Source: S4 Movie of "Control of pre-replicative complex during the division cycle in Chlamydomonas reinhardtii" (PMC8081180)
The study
The authors use cell-cycle and replication mutants and fluorescently tagged proteins to examine how DNA replication proteins are controlled in the single-celled green alga Chlamydomonas, which grows through a long G1 and then normally divides several times in quick succession.

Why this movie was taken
It follows MCM4-Venus, a tagged subunit of the MCM replicative helicase, in a cycb1-5 (cyclin B) mutant, for comparison with wild type and other mutants. Cells arrested in G1 by nitrogen deprivation were moved to agarose pads and imaged at 33°C with a 63X objective. Left: greyscale transmitted-light view. Right: MCM4-Venus (green) and, presumably, chloroplast autofluorescence (red; the movie has no colour key). A red trace above is plotted against hours after plating; its vertical quantity is unlabelled. The upper right plot is empty in the frames seen. One frame every 3 min; the printed clock runs from 08:00 to 17:57 (h:min). The white bar at lower left has no stated length.

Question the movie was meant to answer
Where is MCM4-Venus in this mutant cell, and does its distribution or brightness change over time?

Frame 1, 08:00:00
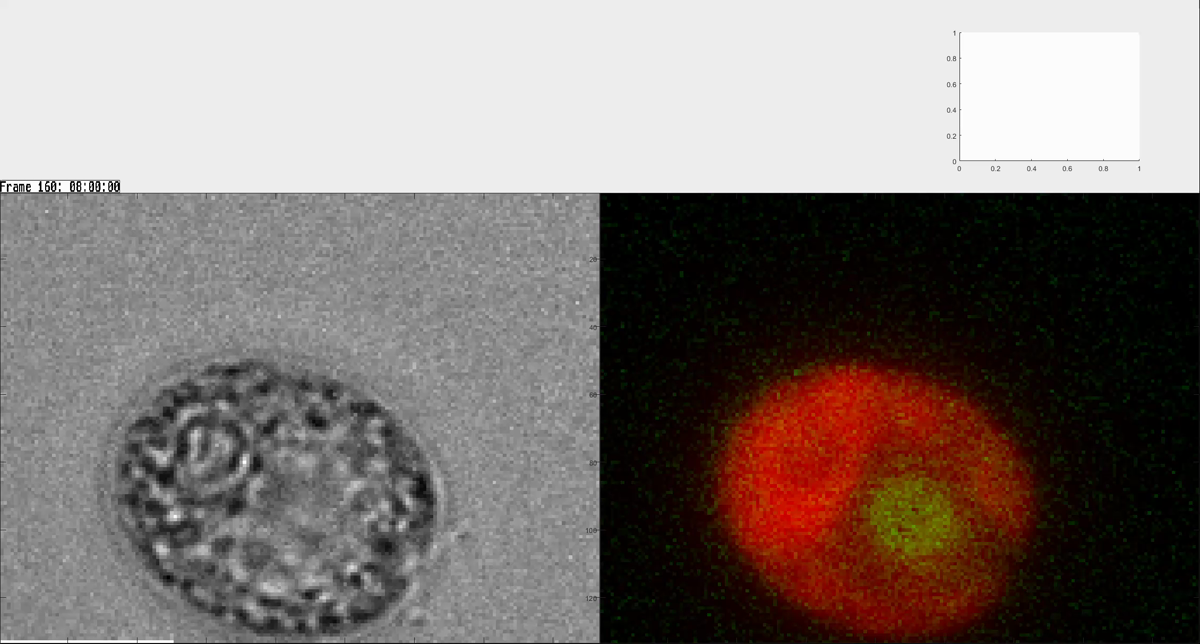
This single Chlamydomonas cell should be near the end of its long G1, when wild type switches from growth to rapid rounds of S phase and mitosis. A cup-shaped chloroplast fills most of the cell: its thick base, the region of strongest autofluorescence, surrounds the ringed pyrenoid seen in transmitted light, where carbon fixation is concentrated. The nucleus sits in the hollow of the cup. MCM4-Venus is concentrated there in one rounded, fairly even domain, with little distinct signal elsewhere above the chloroplast's background.

In eukaryotes generally, ORC, CDC6 and CDT1 load the MCM2-7 helicase onto origins when CDK activity is low; CDK then helps fire those origins and blocks reloading until mitosis ends. Cyclin B-CDK drives mitotic entry, so a cycb1 mutant, probably non-functional at 33°C, tests what happens to MCM when that step fails: does it remain nuclear, leave and return in cycles, or disappear?

At 8 h the cell is large and undivided, with no cleavage furrow and one MCM4-positive nucleus, consistent with late G1 or an early replication stage. Nuclear MCM4 alone cannot distinguish these, because helicase bound to chromatin and helicase free in the nucleoplasm would look alike here.

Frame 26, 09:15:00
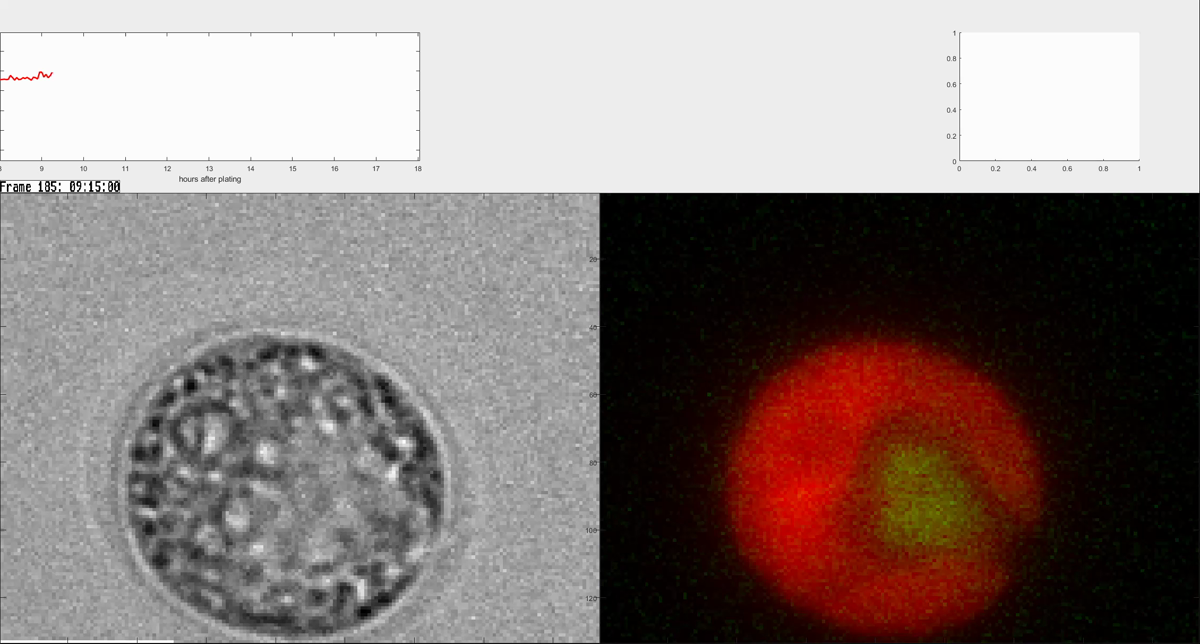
The cell keeps MCM4-Venus in a single nucleus over these 75 minutes, and that nucleus seems to be enlarging. The MCM4 domain goes from a compact disc to a broader, more angular patch filling more of the chloroplast cup's hollow. Its signal spreads over this larger area without clearly spilling into the cytoplasm. Nuclear growth could reflect continuing cell growth, DNA replication, or both. Part of the apparent widening may come from focus, which drifts over this interval.

The cell body also becomes rounder, but no cleavage furrow forms and the pyrenoid stays single. Wild-type Chlamydomonas divides roughly every 30 to 40 minutes once its rapid cycles begin. A cell that had already entered that phase should have cleaved by now, so this one is either still before it or, probably later if not already, held back by lack of cyclin B. Persistent nuclear MCM4 fits both: nothing yet shows MCM4 leaving and returning.

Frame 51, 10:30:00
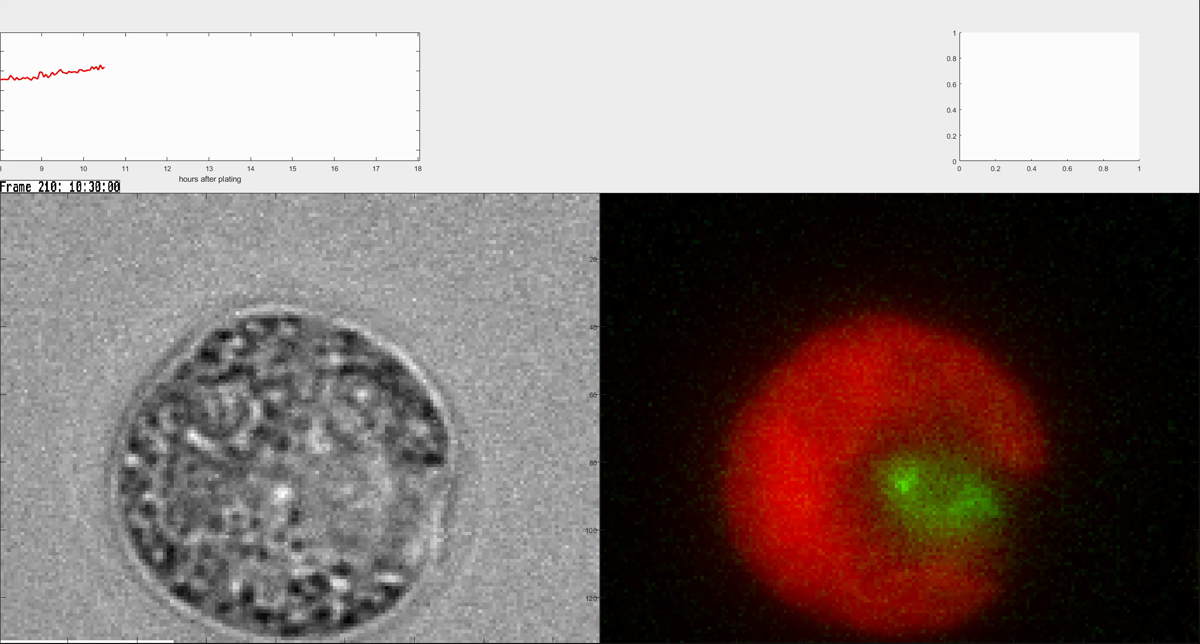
The cell keeps MCM4-Venus in one nucleus, but the protein is no longer evenly spread there. Nuclear signal becomes more distinct from the chloroplast background by about 09:54, and a dimmer centre follows by 10:00, perhaps a nucleolus excluding MCM4. One compact bright focus forms beside the chloroplast base by 10:12 and, after fading briefly, is strongest at 10:30, with a broader patch opposite. Because it keeps its place for about 18 minutes, MCM4 is probably truly concentrated there, perhaps on particular chromatin or beside the nucleolus. MCM4 may also be accumulating, as expected near the start of division cycles. The patches lie within one domain, so they are not evidence of two nuclei.

The chloroplast cup now opens clearly at the cell edge, with the nucleus near the gap. That could be reorganisation before cleavage or a turn of the cell; no furrow crosses it and the pyrenoid stays single. Nor does MCM4 visibly disperse into the cytoplasm: at 09:42 the whole Venus image dims for one frame, background included, so that is a display change and not MCM4 leaving. The nuclear enlargement suggested earlier has not clearly continued.

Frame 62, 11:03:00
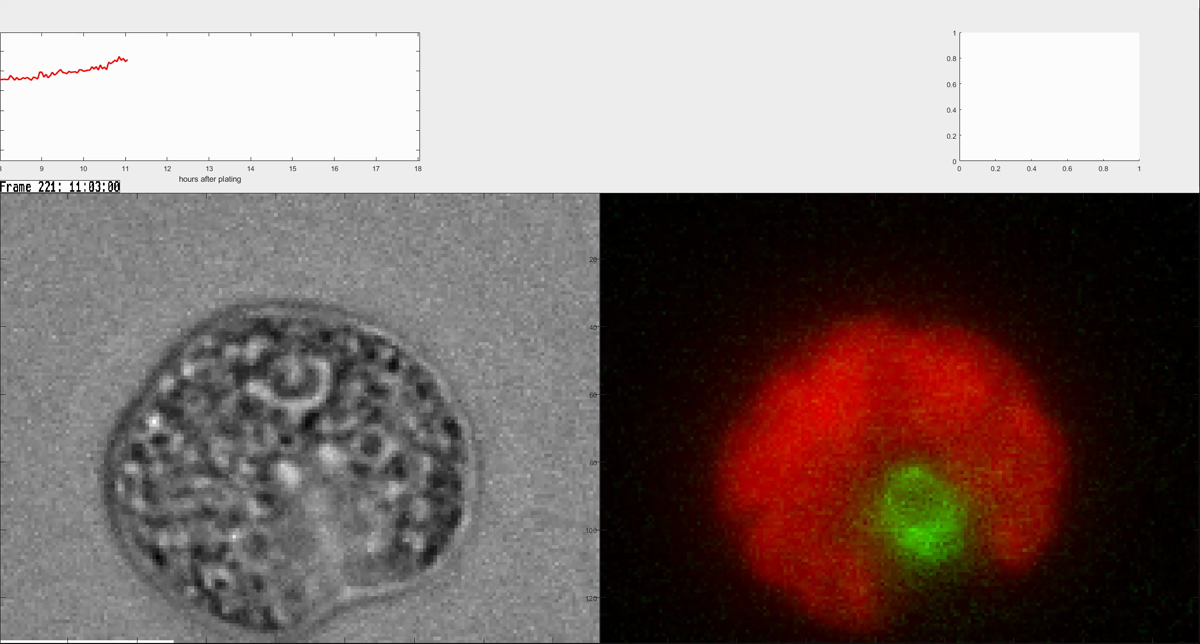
The cell is gathering MCM4-Venus into a rounder, brighter nucleus while its surface starts to change shape at the mouth of the chloroplast cup. The bright focus lasts until about 10:42, roughly half an hour in all, then weakens as MCM4 forms a more even rim around a dimmer centre by 10:48. That rim persists, with the strongest signal on the side facing the cup opening by 11:03. A nucleolus excluding MCM4 therefore looks more likely. MCM4 is probably accumulating, judged from the nucleus itself; the steeper trace follows the cell's total chloroplast signal and does not report MCM4.

The cell margin beside the nucleus flattens by about 10:57 and is indented by 11:03, where organelle-poor cytoplasm reaches the edge. Pyrenoid, nucleus and opening shift together in the last minutes, so the cell has turned. The indentation may be the early notch that arrested cycb1 cells form at their anterior end, where microtubules are organised near the basal bodies [PMC9448001]. No furrow crosses the cell. With one nucleus and no MCM4 dispersal, nothing shows that mitosis has begun.

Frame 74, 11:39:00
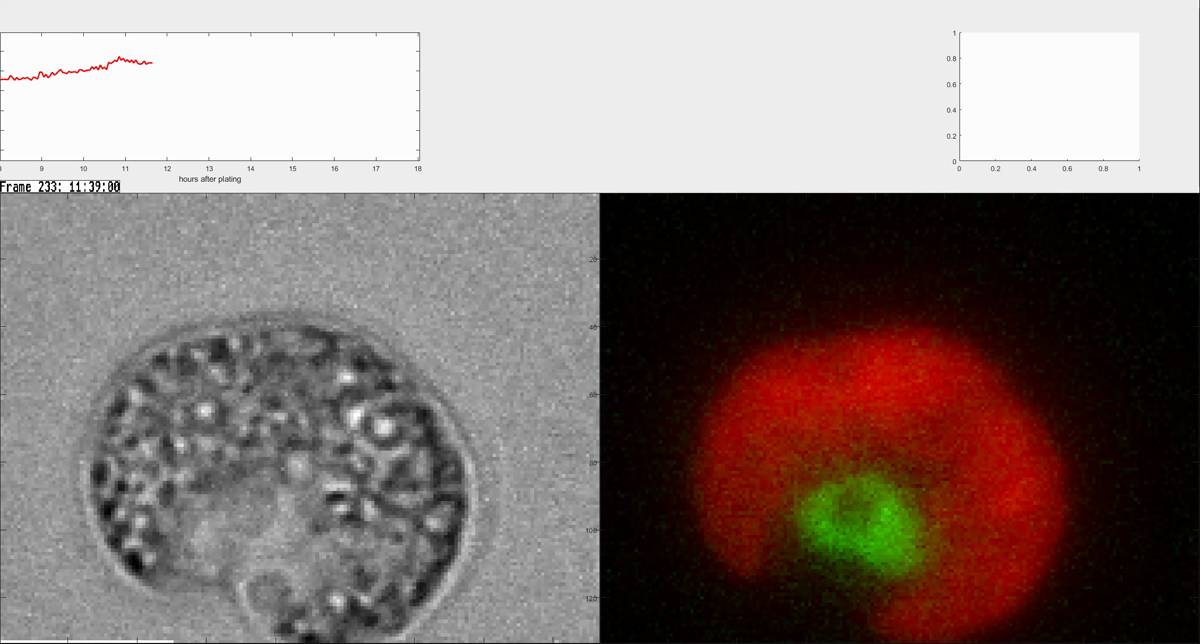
The cell is deepening the indentation at the chloroplast cup's mouth into a sharp notch without dividing its nucleus. The notch is distinct by about 11:21 and has lasted, with a rounded lobe bulging beside it. It does not cross the cell. This matches other work, in which arrested cycb1 cells form an initial notch at the anterior end, yet never split their microtubule focus, build a spindle or extend furrow microtubules into the cell [PMC9448001]. The notch is therefore probably an early, CYCB1-independent step at the future cleavage site, not an active furrow. A ring-like body in the lobe from about 11:27 may be a contractile vacuole. Pyrenoid and cup opening rotate together, so the pyrenoid's later fading is probably turning or focus, not its division.

MCM4-Venus stays in one nucleus, which broadens from about 11:27 while keeping its dimmer centre, further support for a nucleolus. Nuclear MCM4 stays near its 11:03 level. Absence of visible dispersal fits a block before mitosis, but does not prove replication occurred.

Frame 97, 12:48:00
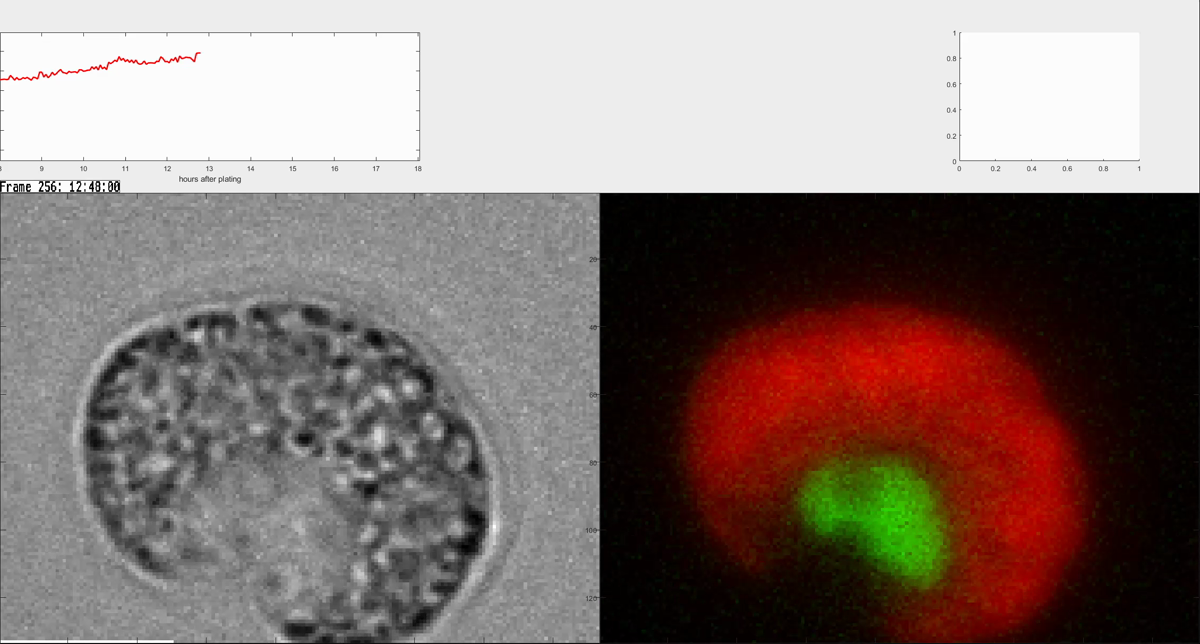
The cell appears stalled rather than dividing: more than an hour after the notch formed, cleavage is still incomplete and MCM4-Venus remains in one nucleus. That exceeds a typical wild-type rapid division cycle of 30 to 40 minutes, so a block before mitosis, as expected without cyclin B, is now better supported. The notch changes shape but does not visibly advance across the cell, which keeps growing.

The nucleus is enlarging and losing its round outline. MCM4 fills a broad lobe reaching toward the notch side and a smaller lobe beside it, joined by a bridge that is concave toward the cup opening, especially at 12:36 and 12:48. The pocket low in MCM4, probably the nucleolus, stays next to the chloroplast base. The inward notch may press on the nucleus, or the centrin fibres known to join basal bodies to the nucleus [PMC1174865] may hold part of it there; both are guesses, and turning could contribute. The joined lobes do not show nuclear division. Nuclear MCM4 is brighter than near 11:39, by roughly a fifth, so accumulation has continued through the arrest.

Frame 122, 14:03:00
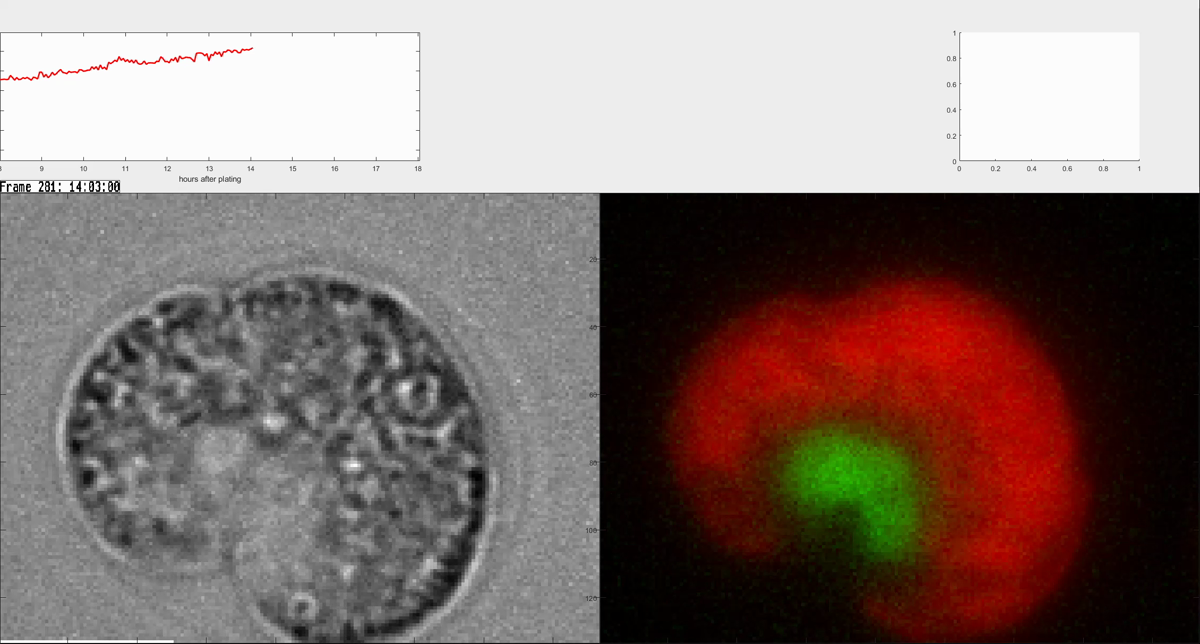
The cell is bending around its long-standing notch, yet MCM4-Venus remains in one continuous nucleus, so shape change has gone further than nuclear division. The lobe beside the notch rounds up and narrows the gap, and the notch seems deepest around 14:00, still without crossing the cell. At 14:03 the opposite surface and chloroplast margin show a second, shallow dent. It is absent in the frames just before, so it may be brief and does not by itself show active furrowing.

The nucleus stays bent around the inner side of the notch. Its notch-side lobe is clearly brighter around 13:24, but MCM4 is more even across the bend by 13:51, so this was not lasting segregation. The presumed nucleolar pocket is now hard to see, perhaps because of focus.

Nuclear MCM4 stays about as bright as at 12:48 while its area holds or grows slightly. The creeping trace follows total chloroplast signal in the enlarging cell. Continued nuclear retention over three hours after the notch formed, without visible dispersal, strengthens the case for a block before mitosis.

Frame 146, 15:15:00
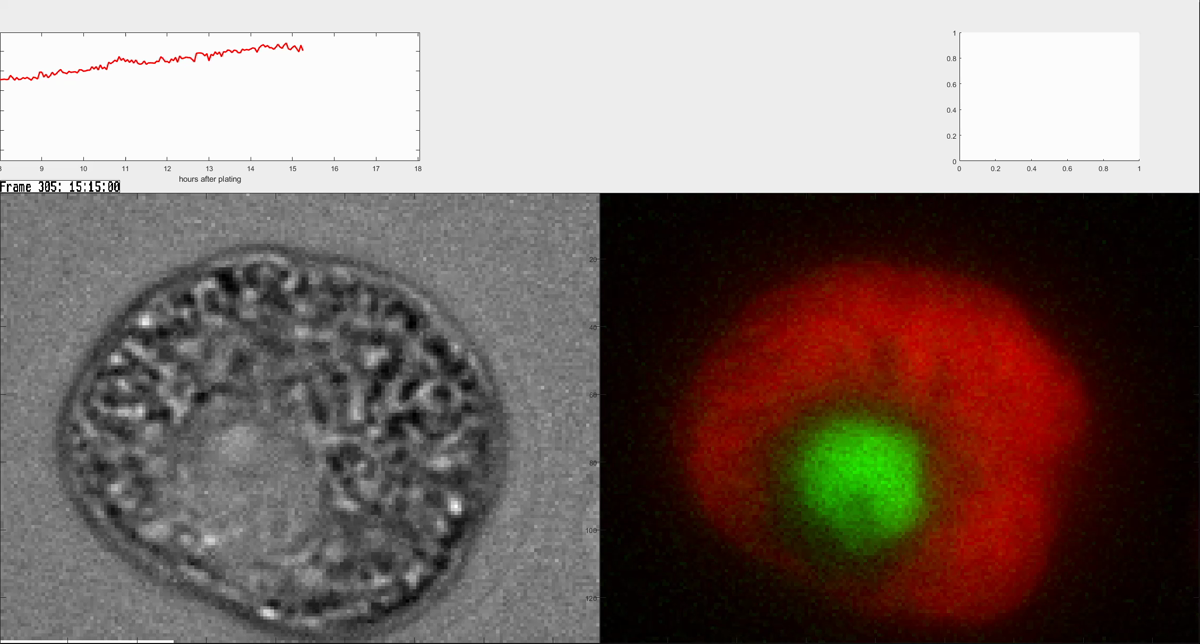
The cell seems to lose its two-lobed form without having divided, but probably because its view changes: the notch persists until about 14:51, shallows by 15:03 and is no longer visible by 15:15, when the outline is nearly round. The change begins with a focus shift at 14:54 to 15:00 that blurs nucleus and chloroplast together, and the gap in the chloroplast at the cup's mouth remains through 15:15. The notch is therefore more likely turned or focused out of view than regressed. The pyrenoid also becomes hard to see.

The nucleus looks rounder in parallel. MCM4-Venus goes from a bent band to a compact, brighter domain, as expected if the band is now seen from another angle, or if the nucleus really rounded up. Its dim pocket faces the cup opening, so it may be the remaining concavity rather than the nucleolus.

The trace, which follows chloroplast signal, flattens and then dips slightly. MCM4 itself is bright again once focus recovers and shows no dispersal, consistent with a block before mitosis.

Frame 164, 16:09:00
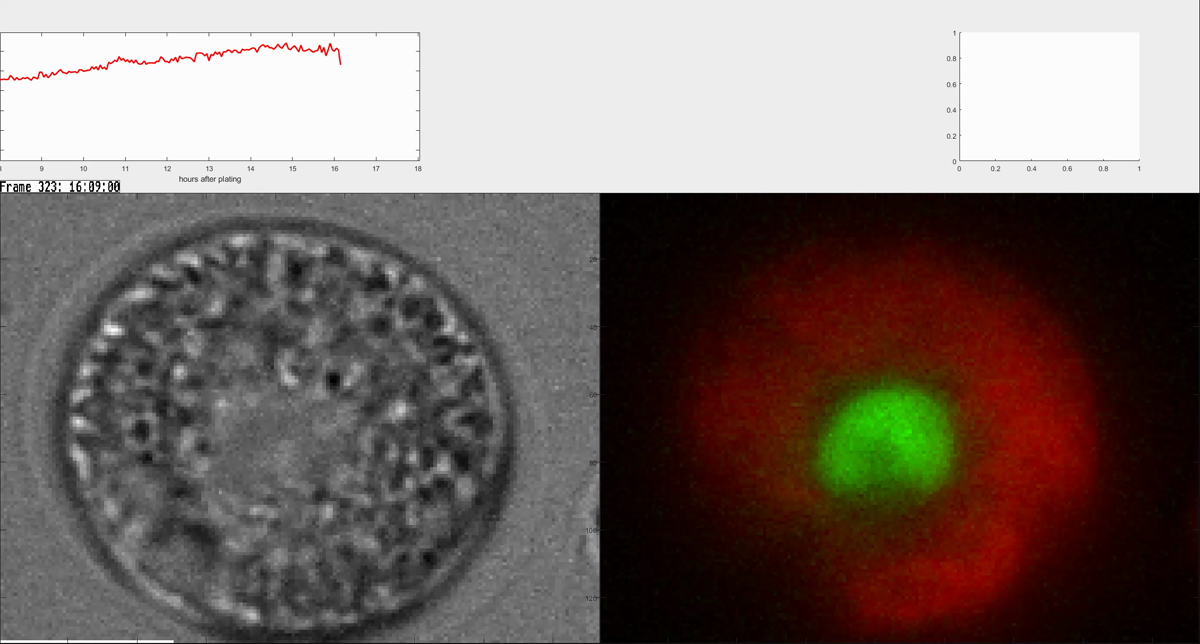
The cell still holds MCM4-Venus in one nucleus and has neither divided nor settled into a stable new shape. Dents in the chloroplast margin sharpen again around 15:51 to 16:00. By 16:03 to 16:06 an organelle-poor pocket lies at the cell edge where the chloroplast has its gap, and a thin boundary continues across it, so the cell can look almost circular at 16:09 while still notched inside. The notch seen earlier therefore probably persists, perhaps beneath the cell wall, and moves in and out of view as the cell turns; a vacuole or clear cytoplasm could look similar.

The nucleus stays compact, and a smooth, organelle-poor region in transmitted light matches it. MCM4 looks angular at 15:33, nearly even by 15:51, then forms a horseshoe around a dim pocket at 16:09. That could be the bent nucleus seen from another side or a nucleolus excluding MCM4; it is not separation into two nuclei.

Chloroplast signal drops sharply at the end, and the trace, which follows it, drops too. Nuclear MCM4 remains bright without visible dispersal, so this is not MCM4 loss; turning, focus or bleaching could dim the chloroplast. The block before mitosis still fits.

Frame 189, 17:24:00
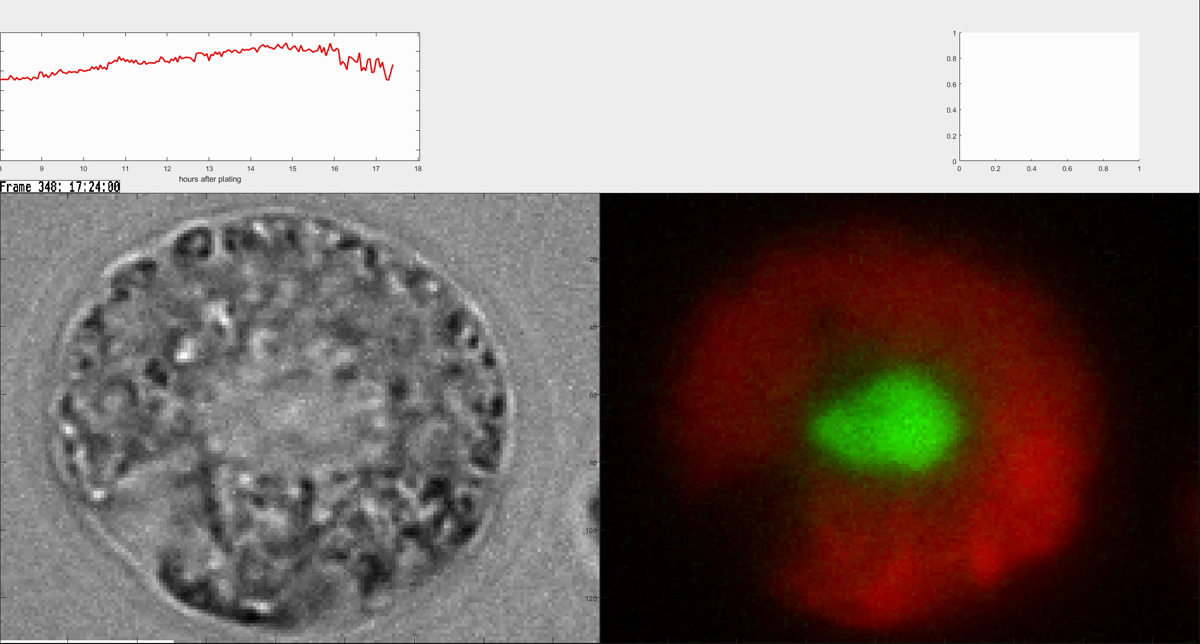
The cell remains undivided with MCM4-Venus in one nucleus, while the cleft at the chloroplast cup's mouth shows more clearly. An organelle-poor pocket comes and goes at the cell edge from about 16:51, is smooth and rounded by 17:03, and by 17:24 is a sharp-sided wedge extending toward the nucleus, matched by a gap in the chloroplast. A thin boundary still closes its outer side. Probably the notch persisted and was turned out of view, perhaps beneath the cell wall. A vacuole or the cup opening itself could contribute to the clear wedge.

The nucleus repeatedly changes outline, from oval to angular to round, and at 17:24 tapers toward the cleft side. This suggests a link to, or pressure from, the notch, or a changing view, not nuclear division.

Chloroplast signal swings widely around a lower level, and the trace follows it. Nuclear MCM4 dims by about a fifth at 17:12 to 17:15 as focus shifts, then recovers by 17:18 without appearing in the cytoplasm. In wild type it falls by about half at a division. MCM4 therefore stays nuclear, and the block before mitosis still fits.

